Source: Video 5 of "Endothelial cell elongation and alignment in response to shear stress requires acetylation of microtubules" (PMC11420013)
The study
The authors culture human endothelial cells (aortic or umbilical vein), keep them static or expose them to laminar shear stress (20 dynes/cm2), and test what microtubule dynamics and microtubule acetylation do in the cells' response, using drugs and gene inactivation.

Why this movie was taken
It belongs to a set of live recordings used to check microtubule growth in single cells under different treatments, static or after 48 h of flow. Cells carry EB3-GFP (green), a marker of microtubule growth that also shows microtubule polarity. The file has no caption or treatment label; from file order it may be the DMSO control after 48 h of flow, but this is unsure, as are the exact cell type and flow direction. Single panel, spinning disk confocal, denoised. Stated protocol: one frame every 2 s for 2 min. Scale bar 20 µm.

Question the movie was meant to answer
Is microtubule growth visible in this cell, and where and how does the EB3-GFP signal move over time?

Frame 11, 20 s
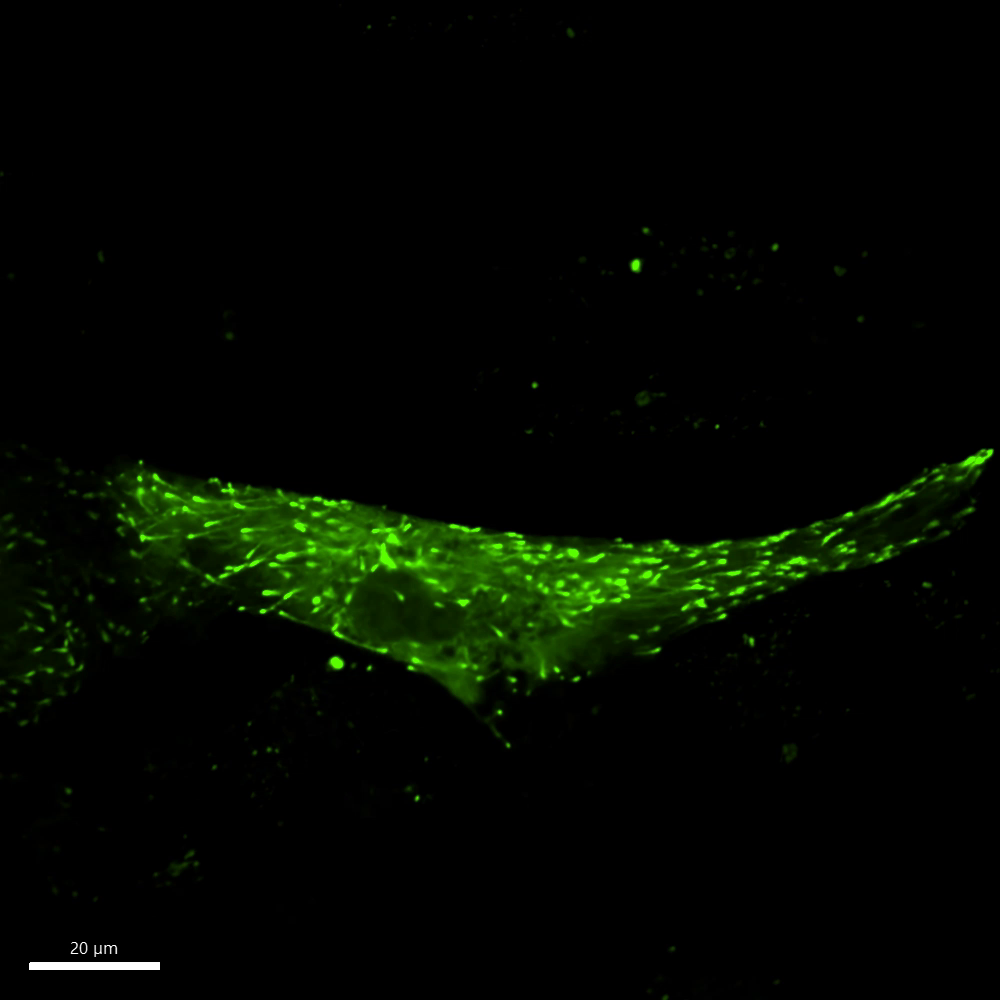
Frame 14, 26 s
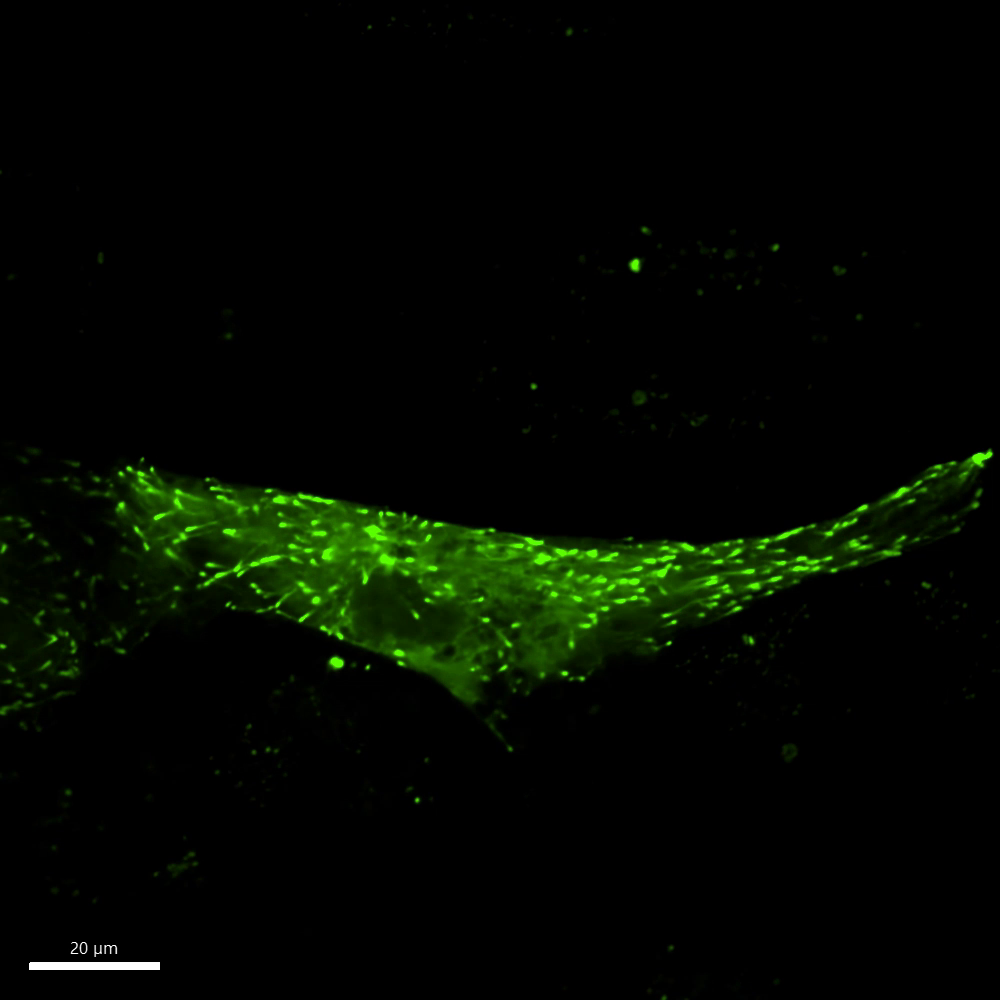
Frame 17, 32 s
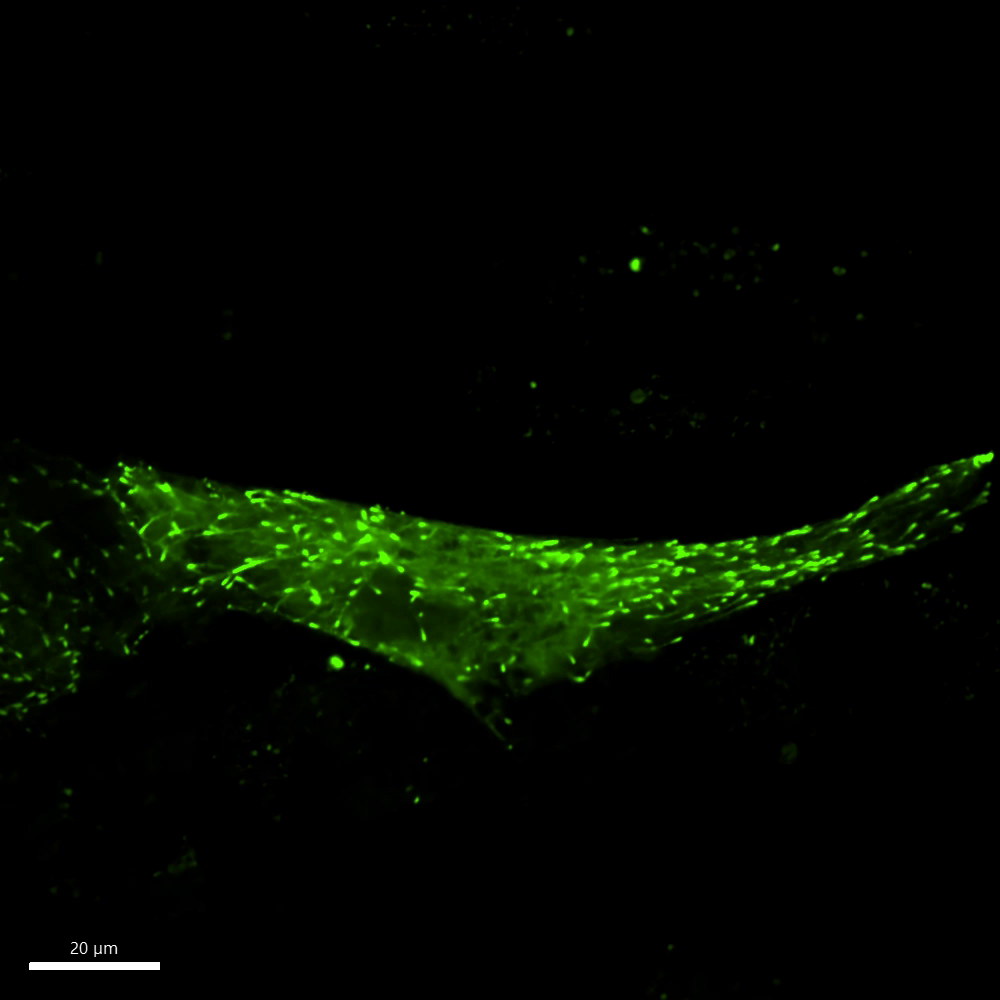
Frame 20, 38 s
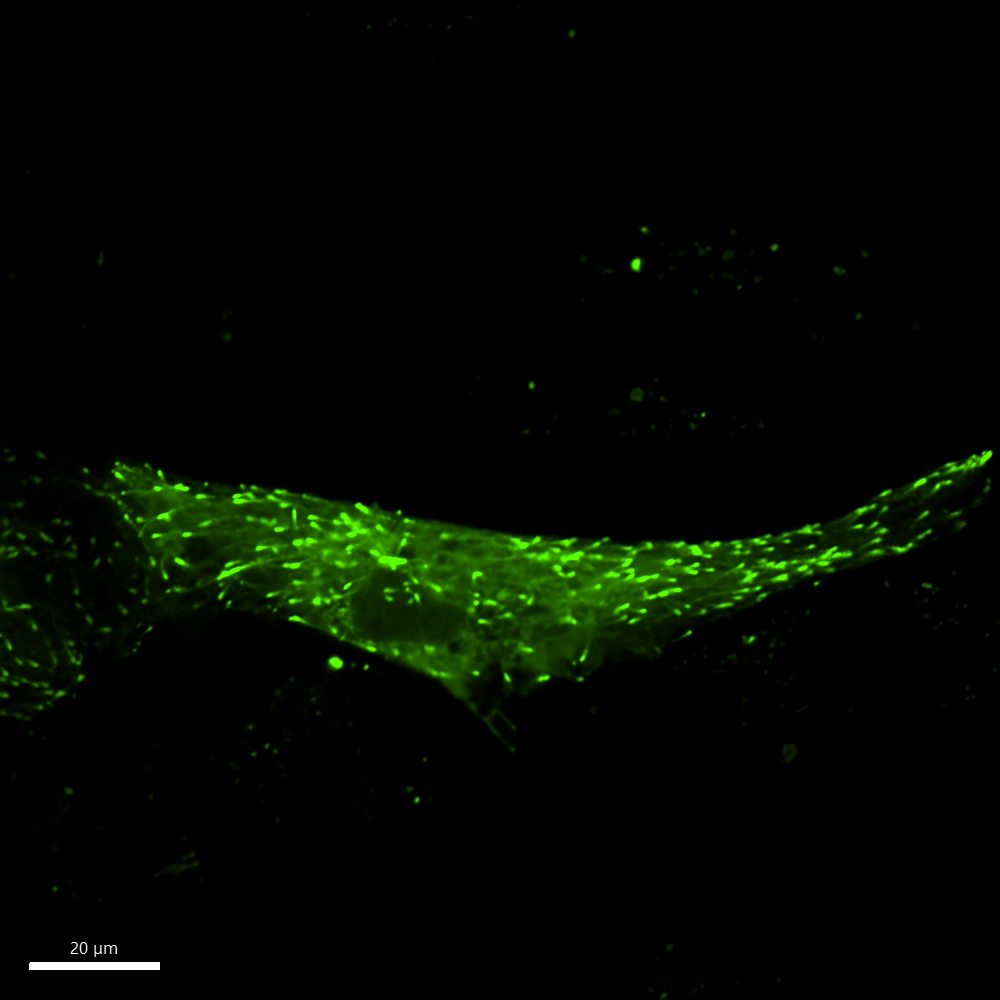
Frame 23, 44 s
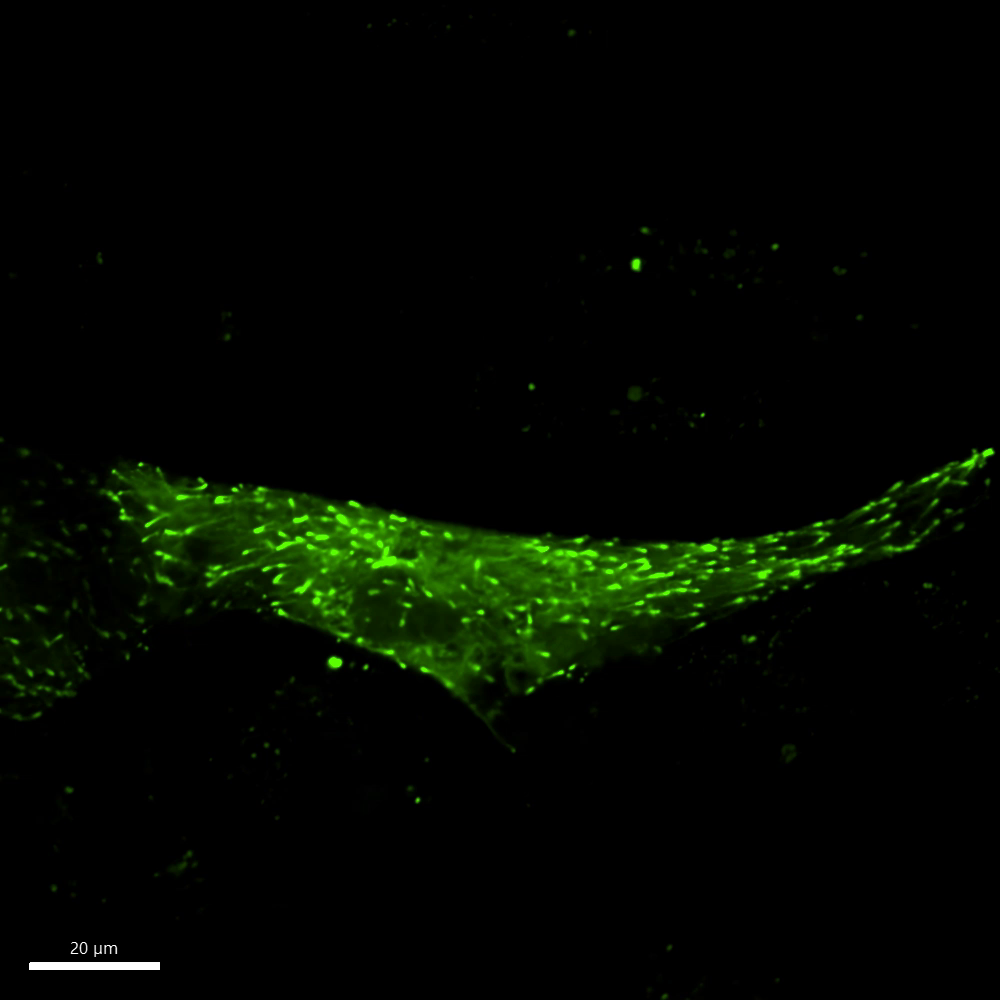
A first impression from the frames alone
The probable centrosome seems to send growing microtubules to different sectors in turn. Seen: comets crowd between the focus and the upper margin at about 20-54 s. That side is then sparser, apart from a small cluster near 68 s, while the focus draws out into an armward streak at about 68-78 s. Spurs and comets toward the upper margin return at about 86-108 s. The focus stays in place but changes from clump to bar to streak to compact core to star. Established: EB3 leaves older lattice within seconds, so the shape of the focus reports the latest departures. Inference: nucleation or release may be biased in direction for tens of seconds, or pre-existing bundles may capture new ends in turn. The notes record crowding at the margin; the possible alternation with the arm side is the added point. There is barely one cycle, a flank region away from this zone swings about as slowly, and focus drift could contribute.

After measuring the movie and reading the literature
Alternating microtubule directions at centrosome not shown
In one filmed cell a bright spot beside the nucleus changes shape and the crowd around it thins and refills, but the 35 microtubule tips tracked leaving it in the two suspected directions did not take turns in time.

The claim needs growing ends to leave the focus towards different sectors at different times. That test was run and came out against it; markers, z-stacks and a longer recording, needed for mechanism, do not exist here. Everything below concerns one cell and about one cycle.

In this control endothelial cell after flow (HUVEC in Fig S1D; HAEC in the montage), EB3-GFP comets spread from a bright focus on the upper nuclear rim, probably the centrosome. What the reader saw is partly there. The focus stays in place while its outline changes. The area towards the upper margin holds about 11 spots per frame early, 8.5 at 68-78 s, and 12.4 at 86-108 s. The arm side is brightest during the dip.

Departures tell another story. Of 50 tracked, 14 went up and 21 armward. In the windows said to favour the upper margin fall 10 of 14 upward and also 13 of 21 armward ends, both above expectation; during the streak only 2 of 21 armward ends left, against 3.8 expected. Arm comet number does not rise then. The streak is therefore best read as a few overlapping bright ends. Some of the upper crowd crosses obliquely or belongs to a clump that breaks apart, rather than leaving the focus.

How strong is this negative? I injected comets at four other sites of the cell and ran the whole tracking and test. When 90% kept to their windows the test always detected it; at 75% it did so in 56-81% of runs. Strong alternation is unlikely; a partial bias remains possible, more so because tracking at the crowded focus loses half or more of injected comets.

Measurements against my reading: brightness 4-9 um from the focus is anticorrelated between the two sectors (r -0.50 and -0.39). Allowing for ring choice, 2.4% of control centres match it, and removing nuclear area leaves it intact. But counts in the same rings show nothing, the brightness test missed injected alternation, other sector pairs here are more negative, and Video9's focus also has pairs near -0.5. Focus is a partial confound: the nuclear profile is smallest during the streak.

Video9, the one testable control, shows no alternation in 78 departures.

Published interphase centrosomes emit about 15-28 ends per minute beside non-centrosomal clusters, and HUVECs have both. That ordinary picture suffices. The source paper does not analyse it.

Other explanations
1. Focus or height drift: 0.30 as contributor, 0.07 as main cause. For: dark nuclear area falls from about 4000 to 2435-2900 px at 68-78 s, the streak window, then rises to 4400-4870; arm comet count follows it (r about 0.42-0.44, nominal p 0.015). Against: up and arm brightness do not follow it (r 0.14, 0.02) and anticorrelation remains after removing it.
2. True directional bias lasting tens of seconds: 0.08. For: outer-ring brightness. Against: 35 departures.
3. Pre-existing bundles guiding successive ends: 0.10 as local effect. For: streak and later comets share a line near 340 degrees. Against: the 21 arm departures span the movie; fixed bundles alone do not make turns.
4. Non-centrosomal or Golgi growth feeding the upper crowd: 0.20 as contributor. For: detached moving clump. Untestable without markers.

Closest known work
Nearest opened: PMC6698575 (passages), 3T3 EB3-RFP: the active centrosome is a comet cluster worth about 30 comets emitting about 15-20 microtubules per minute, with separate growth hot spots. Same: bright focus, steady output, extra clusters. Differs: fibroblasts; no sector-by-time test in passages read.
PMC5898915 (opened, passages): HUVEC EB3-GFP shows a centrosomal focal point plus many non-centrosomal microtubules; no temporal direction test seen.
PMC4074188 (opened, passages): U2OS, about 28 ends per minute, radially; direction over time not seen.
PMC9879976 (opened, keyword passages): nothing on direction.
PMC7394546 (abstract only): lasting axonward bias from neuronal Golgi, not alternation.
What is left as new: nothing established. No paper on alternation was found, but the alternation itself is not shown.

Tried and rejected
First ring-crossing tracker: 37 outward events, up 12, arm 14, evenly spread; replaced by a gap-tolerant tracker. Raw-brightness test with injected alternation: not detected, so brightness correlation is a weak test in either direction. Smoothed-rate correlation: underpowered. Event-only power for the Fisher test (0.85 at 75% fidelity) was too optimistic; the end-to-end value is 0.56 (30 injected) or 0.81 (50 injected). The first control script returned nothing. Stage drift: debris moves only a few px. Splices or repeated frames: none seen, frame differences 2.1-2.5 after a first step of 1.35.

